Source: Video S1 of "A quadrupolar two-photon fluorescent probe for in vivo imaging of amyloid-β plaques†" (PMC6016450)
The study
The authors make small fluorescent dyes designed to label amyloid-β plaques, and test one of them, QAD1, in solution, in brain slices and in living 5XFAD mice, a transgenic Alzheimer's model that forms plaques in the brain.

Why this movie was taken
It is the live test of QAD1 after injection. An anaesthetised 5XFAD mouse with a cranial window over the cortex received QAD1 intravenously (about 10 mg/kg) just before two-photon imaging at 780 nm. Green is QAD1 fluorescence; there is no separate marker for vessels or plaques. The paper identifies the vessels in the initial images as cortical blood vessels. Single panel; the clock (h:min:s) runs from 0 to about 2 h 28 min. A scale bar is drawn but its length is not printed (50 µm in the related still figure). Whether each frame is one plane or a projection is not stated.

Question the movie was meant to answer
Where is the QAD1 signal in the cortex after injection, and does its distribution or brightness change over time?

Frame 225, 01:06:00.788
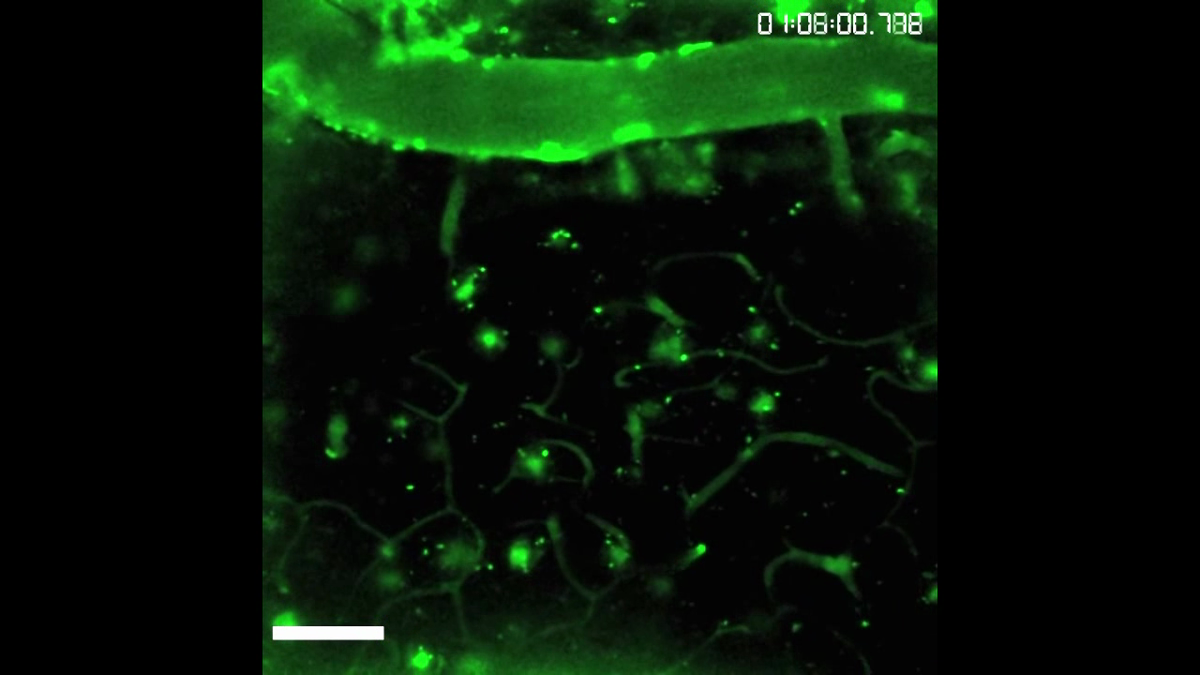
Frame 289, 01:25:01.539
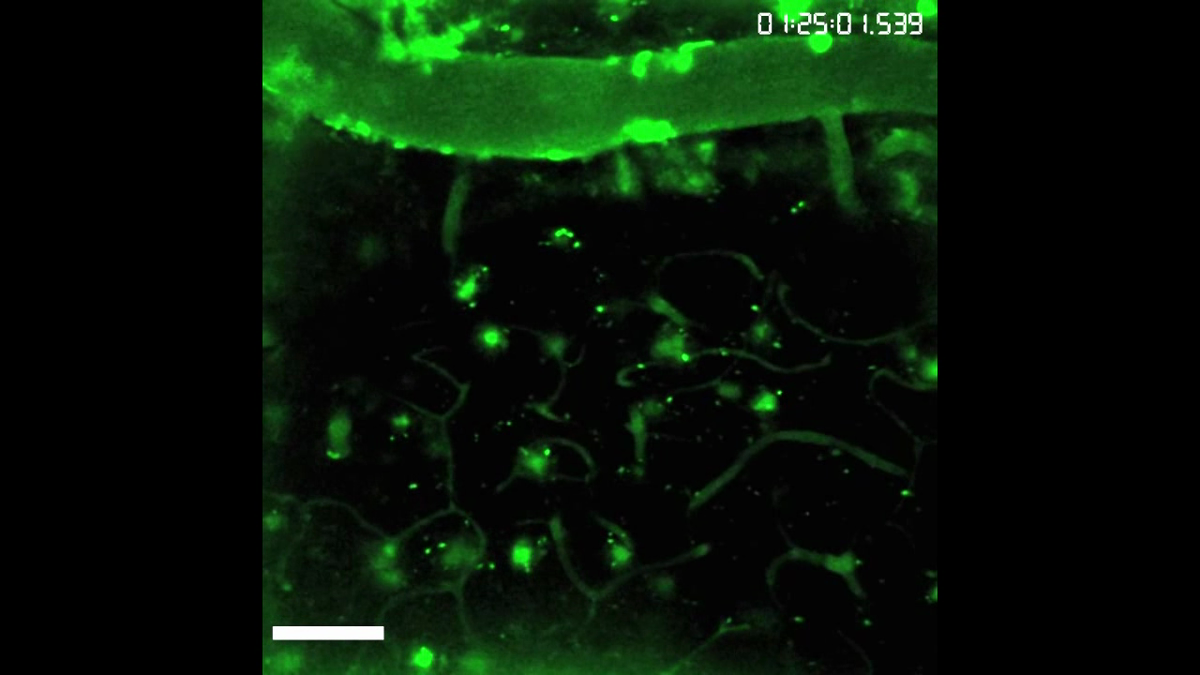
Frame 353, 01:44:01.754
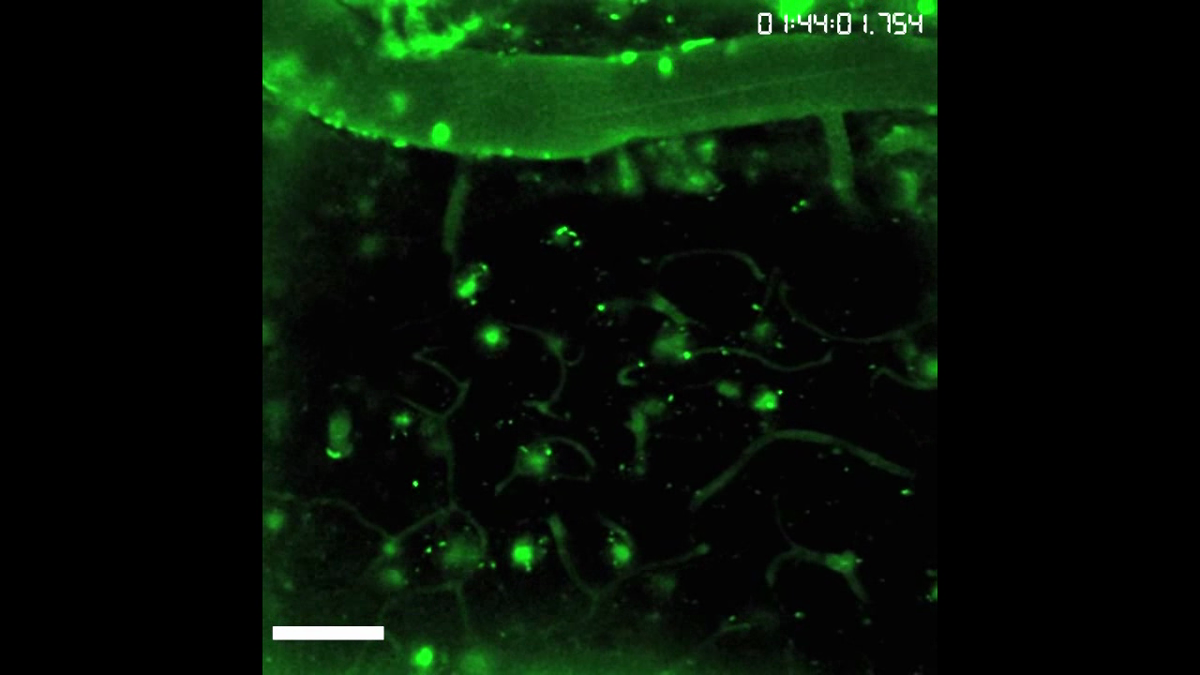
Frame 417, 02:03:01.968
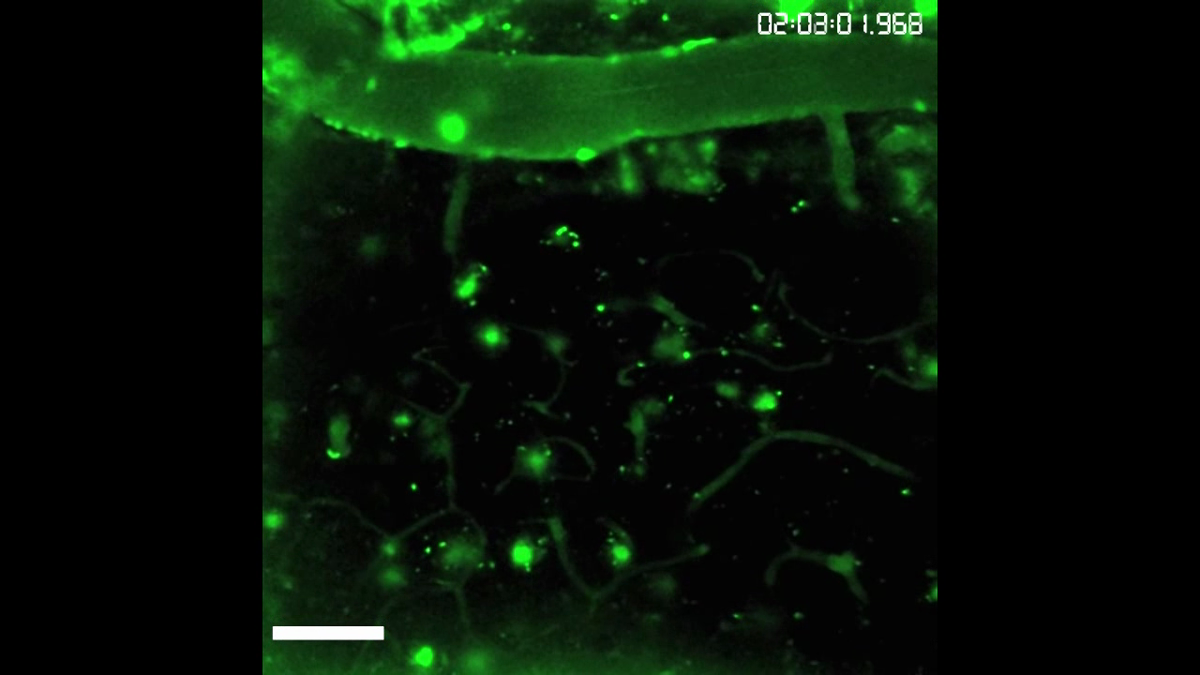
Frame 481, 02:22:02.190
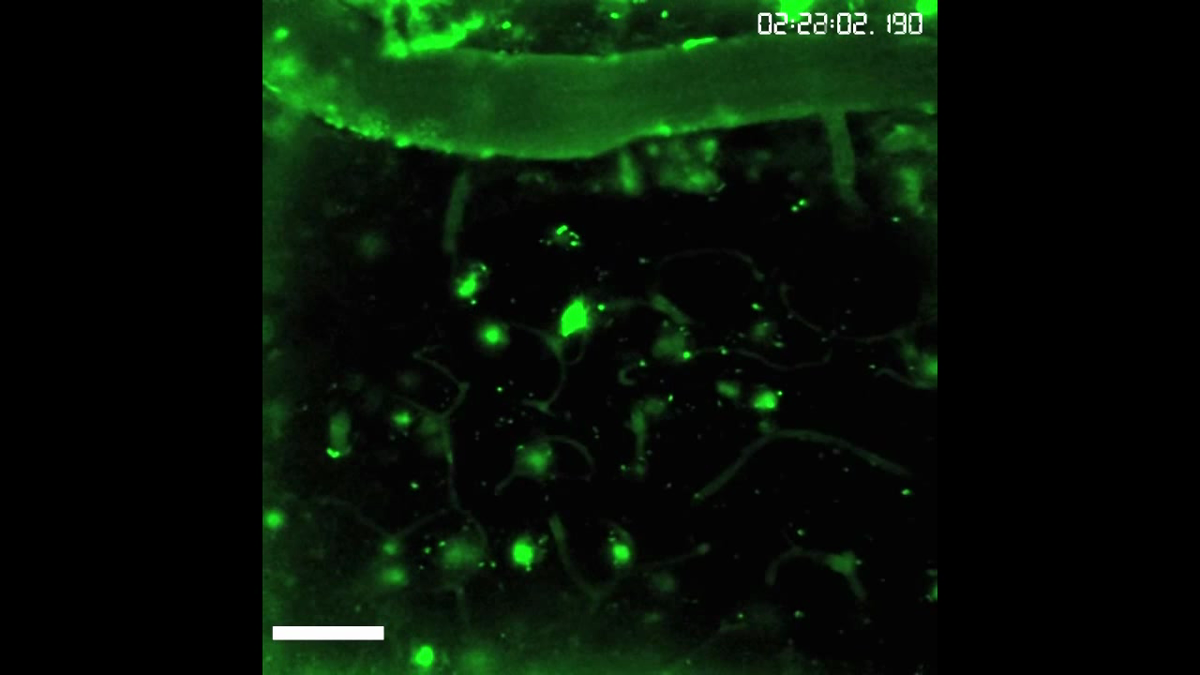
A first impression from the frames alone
Adherent bodies crawl both ways along the venule as well as across it. Seen: a large body moves toward the right part of the venule between frames 230 and 244, is tracked in the notes across the lumen, and reaches the lower wall by frame 287. The cluster it joins then travels the opposite way along the wall (frames 289 to 345). A smaller body zigzags and later creeps the same leftward way (frames 388 to 459). Established: blood flow sweeps free cells past far faster and normally in one direction. Inference: motion in both axial directions at a few µm per minute means one leg probably runs against flow, so this is active crawling rather than rolling. It resembles monocyte patrolling, but cell type is unknown and identity through the cluster is not certain.

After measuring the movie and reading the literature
Vessel-bound body loops both ways along vessel
In a surface vessel of one living Alzheimer's-model mouse brain, one small bright body crept in loops both ways along the vessel, so at times probably against the blood flow, while the two large bodies that could be followed crept one way only, a behaviour already known for white blood cells in such vessels.

What cannot be tested comes first: there is no cell label, no depth information, no direct flow measurement and no control animal. The claim rests on one small body out of three tracked, in one vessel of one mouse.

The first reader proposed that a large body crawled right along the surface vessel and then left, so one leg was against flow. That example fails. Frame 230 holds two bodies, and the one at the right in frame 244 had come from farther right. Followed by the minute, it slants to the upper wall, recrosses and continues left: 41 of 41 steps leftward over 247 µm, with some positions near wall spots less certain. A second large body also moves only left (13 of 13 steps). The reported reversal is an identity swap, and slow downstream motion, active or passive, explains both.

The general idea survives in the smaller, zigzagging body. Between minutes 74 and 111 it loops near the bend, about +24, -25, +28.5 and -24 µm along the vessel, with almost no net displacement over a 151 µm path. One rightward leg is secure: minutes 90-103, 13 of 13 steps, no competing spot within 18 px. The other crosses a black frame into a cluster; 12 µm of it is followed clearly. Static spots wander 0.7 µm. All 12 net-rightward automatic tracks were inspected, and none adds a clear second case.

Flow was inferred from oblique streaks in the raster-scanned lumen. All 28 strict streaks tilt one way, but none falls in the looping period. A looser detector gives 73 against 10 overall, 11 against 3 during the loops, and 4 of 4 during the secure leg. Flow therefore shows no sustained reversal, and the body's opposite legs cannot both follow it. Which leg is upstream depends on assuming a top-to-bottom scan; then it is the rightward one (simulation).

The likeliest reading is a leukocyte, or a particle it carries, crawling on the vessel wall. The 5 µm apparent size and unknown depth leave an aggregate or a cell outside the lumen open. Patrolling by a monocyte is only one option, and the vessel has not been shown to be a venule.

The source paper does not report this in the text, Fig. 6, Fig. S11 or Video S2. Nor is it new biology: labelled leukocytes in mouse pial venules crawl with and against flow with a downstream bias (PMC9128835), and looping or amyloid-associated crawling is reviewed. What remains is one unlabelled instance in a 5XFAD mouse.

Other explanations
1. Different cells strung into one track: true of the reader's large body; under 5% for the small body's 90-103 min leg (isolated, 13 continuous steps). 
2. Drift or tissue motion: under 2%; static spots wander 0.7 µm and a large body moves the opposite way at the same time. 
3. Stalled or oscillating flow with a passive body: about 5%. Against: 4 of 4 streaks keep the sign in the secure leg. For: streaks sample only single minutes, and 3 of 14 in min 73-111 tilt otherwise. 
4. Passive slow rolling or downstream creep alone: not separable from active crawling for the two large bodies; does not explain the small body's reversals. 
5. Dye or amyloid aggregate, or platelet clump, without cell motility: about 10%; size and brightness allow it, self-reversing loops speak against. 
6. Cell outside the lumen (perivascular or meningeal phagocyte over or under the vessel): about 15%; depth unknown, and a looping path across the projected lumen fits. Its later creep along the lower wall does not decide it.

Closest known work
Nearest: PMC9128835 (opened): two-photon imaging of CD45-labelled leukocytes in mouse pial venules; crawling cells displaced 49±29 µm in 30 min, moved with and against flow, net displacement favouring flow (n=62 crawling and adherent leukocytes). Same: pial vessel, method, mixed directions with downstream bias. Differs: identified leukocytes, known flow direction, photothrombotic stroke, no amyloid. 
PMC5742122 (opened): patrolling monocytes go with or against flow with hairpins, loops and waves, usually faster; T cells prefer upstream, neutrophils downstream. 
PMC8485030 (opened): looped, flow-independent crawling; intermittent search near deposits including β-amyloid in brain veins. 
PMC4753285 (opened): patrolling monocytes crawl on Aβ-positive veins; neutrophils crawl in Aβ-bearing vessels; includes 5xFAD. 
Michaud et al. 2013 is known only through these reviews; not opened. 
PMC13622649 (opened, only abstract-length text): rolling and adhesion in leptomeningeal vessels of APP/PS1 mice after anti-Aβ antibody. 
Left as new: only that an unlabelled looping body is visible with an amyloid dye in one 5XFAD mouse.

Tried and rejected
Nearest-peak tracking was captured by stationary wall spots and replaced by hand-seeded, refined tracks. The first minute stack contained duplicated minutes and was rebuilt from clock changes. The strict streak detector found none in min 73-111, so a looser one was run and its opposite angles are reported. The 12 net-right automatic tracks were inspected for further cases and gave no clear one. Six literature searches and five papers opened besides the source; the earlier draft miscounted the searches as seven.

